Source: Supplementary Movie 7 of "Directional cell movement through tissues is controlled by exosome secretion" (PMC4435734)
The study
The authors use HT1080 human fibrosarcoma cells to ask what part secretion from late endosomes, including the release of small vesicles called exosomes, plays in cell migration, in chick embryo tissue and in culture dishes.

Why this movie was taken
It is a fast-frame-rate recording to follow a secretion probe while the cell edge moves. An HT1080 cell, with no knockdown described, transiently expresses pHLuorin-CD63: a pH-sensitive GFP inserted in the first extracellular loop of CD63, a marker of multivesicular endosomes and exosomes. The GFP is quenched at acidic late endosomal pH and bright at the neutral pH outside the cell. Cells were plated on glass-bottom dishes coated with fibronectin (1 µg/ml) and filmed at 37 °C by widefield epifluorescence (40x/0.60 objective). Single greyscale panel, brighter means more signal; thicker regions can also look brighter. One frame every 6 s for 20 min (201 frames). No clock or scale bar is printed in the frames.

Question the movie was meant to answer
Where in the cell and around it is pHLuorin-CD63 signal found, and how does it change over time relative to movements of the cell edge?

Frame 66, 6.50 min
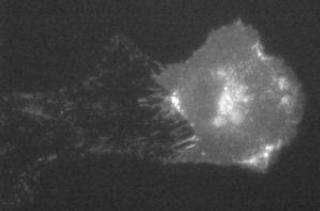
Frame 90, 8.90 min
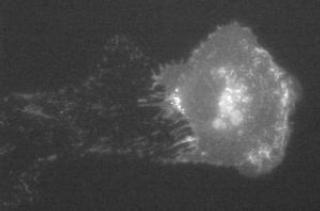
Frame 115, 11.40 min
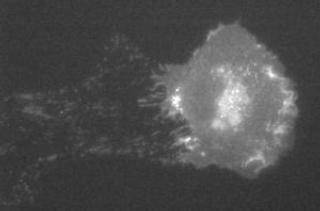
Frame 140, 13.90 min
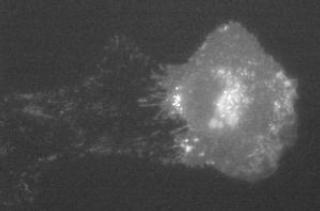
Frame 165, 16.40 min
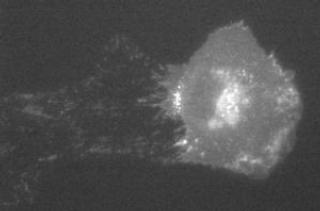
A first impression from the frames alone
CD63 clumps recur at nearly the same place in the central front over several protrusion cycles. Seen: a bright clump or pair of clumps lies in about the same central zone at about 6.2-6.8, 12.5 and 14.8-16.4 min, while the edge outside it advances and withdraws. The notes described each episode separately. Known: in HT1080 cells, late-endosome fusion has been reported at protruding edges. Inference: the recurrence could mark a preferred delivery site, an adhesive deposit around which membrane folds, or simply the place where this sector usually stops withdrawing. Loss of a strong clump there by about 19.5-20 min argues against a purely fixed deposit.

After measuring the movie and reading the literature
Bright patches recur because ruffles fold back repeatedly
In one crawling cancer cell, bright CD63 patches keep reappearing just behind the central front, but most of them slide inward as ruffles do, and their positions were not shown to cluster more than chance along the same band.

No test here can prove that the bright clumps are membrane folds: that needs a membrane marker, and telling a delivery site from an adhesion needs paxillin in TIRF. Neither was filmed. What follows concerns one cell.

The first reader noticed CD63 clumps returning to a small zone behind the central front. They are there in all three named episodes, in a movie free of drift and normalised for its display scaling. They are also there in between. One pixel in the zone stays above 1.25 times cytoplasm throughout frames 61-176, then falls to cytoplasm level by 19.5-20 min. It is a nearly continuous succession, with no deposit bright enough to last.

Most clumps travel. Of 72 front tracks, 81% move inward; in the zone 22 of 27 do, 3 stand nearly still and 2 move outward. The velocity measure returns zero for a stationary blinking spot. The authors' Fig 6c plots the same rearward streaks along another line of this front, and their text calls them membranes that ruffled back.

Is the place special? Sliding tracks along the band gives hotspots as strong as the real one (p 0.38-0.66), while implanted fixed sites were found in 11 of 12 runs. The minimum map has its strongest front spot there, but shifted controls match it. The trail keeps its pattern (0.97); the zone does not (0.15-0.46).

Some measurements lean the other way. Peak density in the two halves of the movie correlates slightly above chance (0.19 against 0.16). The zone's first and last patterns match best at zero shift, and block correlation rises again at lag 6. Nearly still tracks are commoner in the zone than elsewhere, 11% against 4%. The band is steadier in laboratory coordinates than time-shifted profiles predict. A weak local preference therefore remains possible.

The central edge withdraws to nearly the same line (SD 0.5 px) while advances vary (SD 2.2 px). A second method agrees for that sector but not for most others, and clump births do not favour retreat. This fits the reader's third option, that the sector usually stops withdrawing there, without proving it. Adhesions setting the lamellipodium boundary, with ruffling, withdrawal and regrowth, are known in fibroblasts.

The observation stands. The delivery-site and bright-deposit readings are not supported, and repeated rearward ruffling is the likeliest account. The paper shows the ruffles but does not, in what I read, discuss recurrence. Neither of the two sister movies opened could test it.

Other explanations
1. One persistent bright CD63 deposit under the front. Against: signal falls to cytoplasm level at ~1 and 19.5-20 min; the trail keeps its pattern (0.97) and the zone does not (0.15-0.46). For: weak minimum-map spot, the strongest of the front but within the shift null. A faint deposit under ruffles is not excluded. Probability 0.04.
2. Preferred exosome delivery site: would give in-place brightenings clustered beyond chance. Against: 22 of 27 zone tracks move inward, clustering p 0.38-0.66. For: 3 of 27 near-stationary tracks, half-to-half correlation slightly above null. Small fusions cannot be seen in widefield. Probability 0.07.
3. Stable adhesion or lamellum boundary setting where folding starts and retreat stops: for, lab-frame fixity and tight central edge minima; against, minima not tighter in most other sectors and no birth-retreat link. No paxillin channel. It can act within the best explanation; as an added ingredient 0.4.
4. Drift, splice or display scaling: rejected by a check. Probability 0.02.

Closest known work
PMC4435734 (source, opened): reports and plots ruffled-back CD63 fluorescence in this cell; does not examine recurrence at a site. 
PMC2535565 (opened at passages), nearest independent paper: in spreading fibroblasts nascent adhesions set the lamellipodium/lamellum boundary and can be followed by ruffling, withdrawal and regrowth; differs in cell, state and marker (actin, paxillin; no CD63). 
PMC4167701 (opened at passages): lamellipodium cycles coupled to filopodia adhesion maturation. 
PMC7190671 (opened at passages): improved CD63 reporter in HT1080, leading-edge kymographs of vesicle docking and fusion, stationary front deposits. 
PMC5839777 (opened at passages): CD63-pHluorin fusions; no site reuse found in passages returned. 
PMC2925818 (opened at passages): SNARE needs of ruffling versus lamellipodium extension. 
Left as new: only the measurement that clump recurrence in this one cell does not exceed a band-wide null, and a tight retreat line in one sector.

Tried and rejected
Fixed bright deposit by minimum map and block correlation: not supported. Site clustering by track and time-block jitter with implanted fixed episodes: not above chance; one related statistic (half-to-half correlation) slightly above its null. Radial fixity by time-shift null: positive in upper and central sectors, but it breaks edge-ridge timing so cannot identify a site. Clump births tied to retreat: no. Tight retreat line as a rule for the whole front: no. Ridge position from the brightest pixel: too noisy for an edge relation (correlations -0.31 to 0.25). Not run: zone correlation masked to the cell interior.

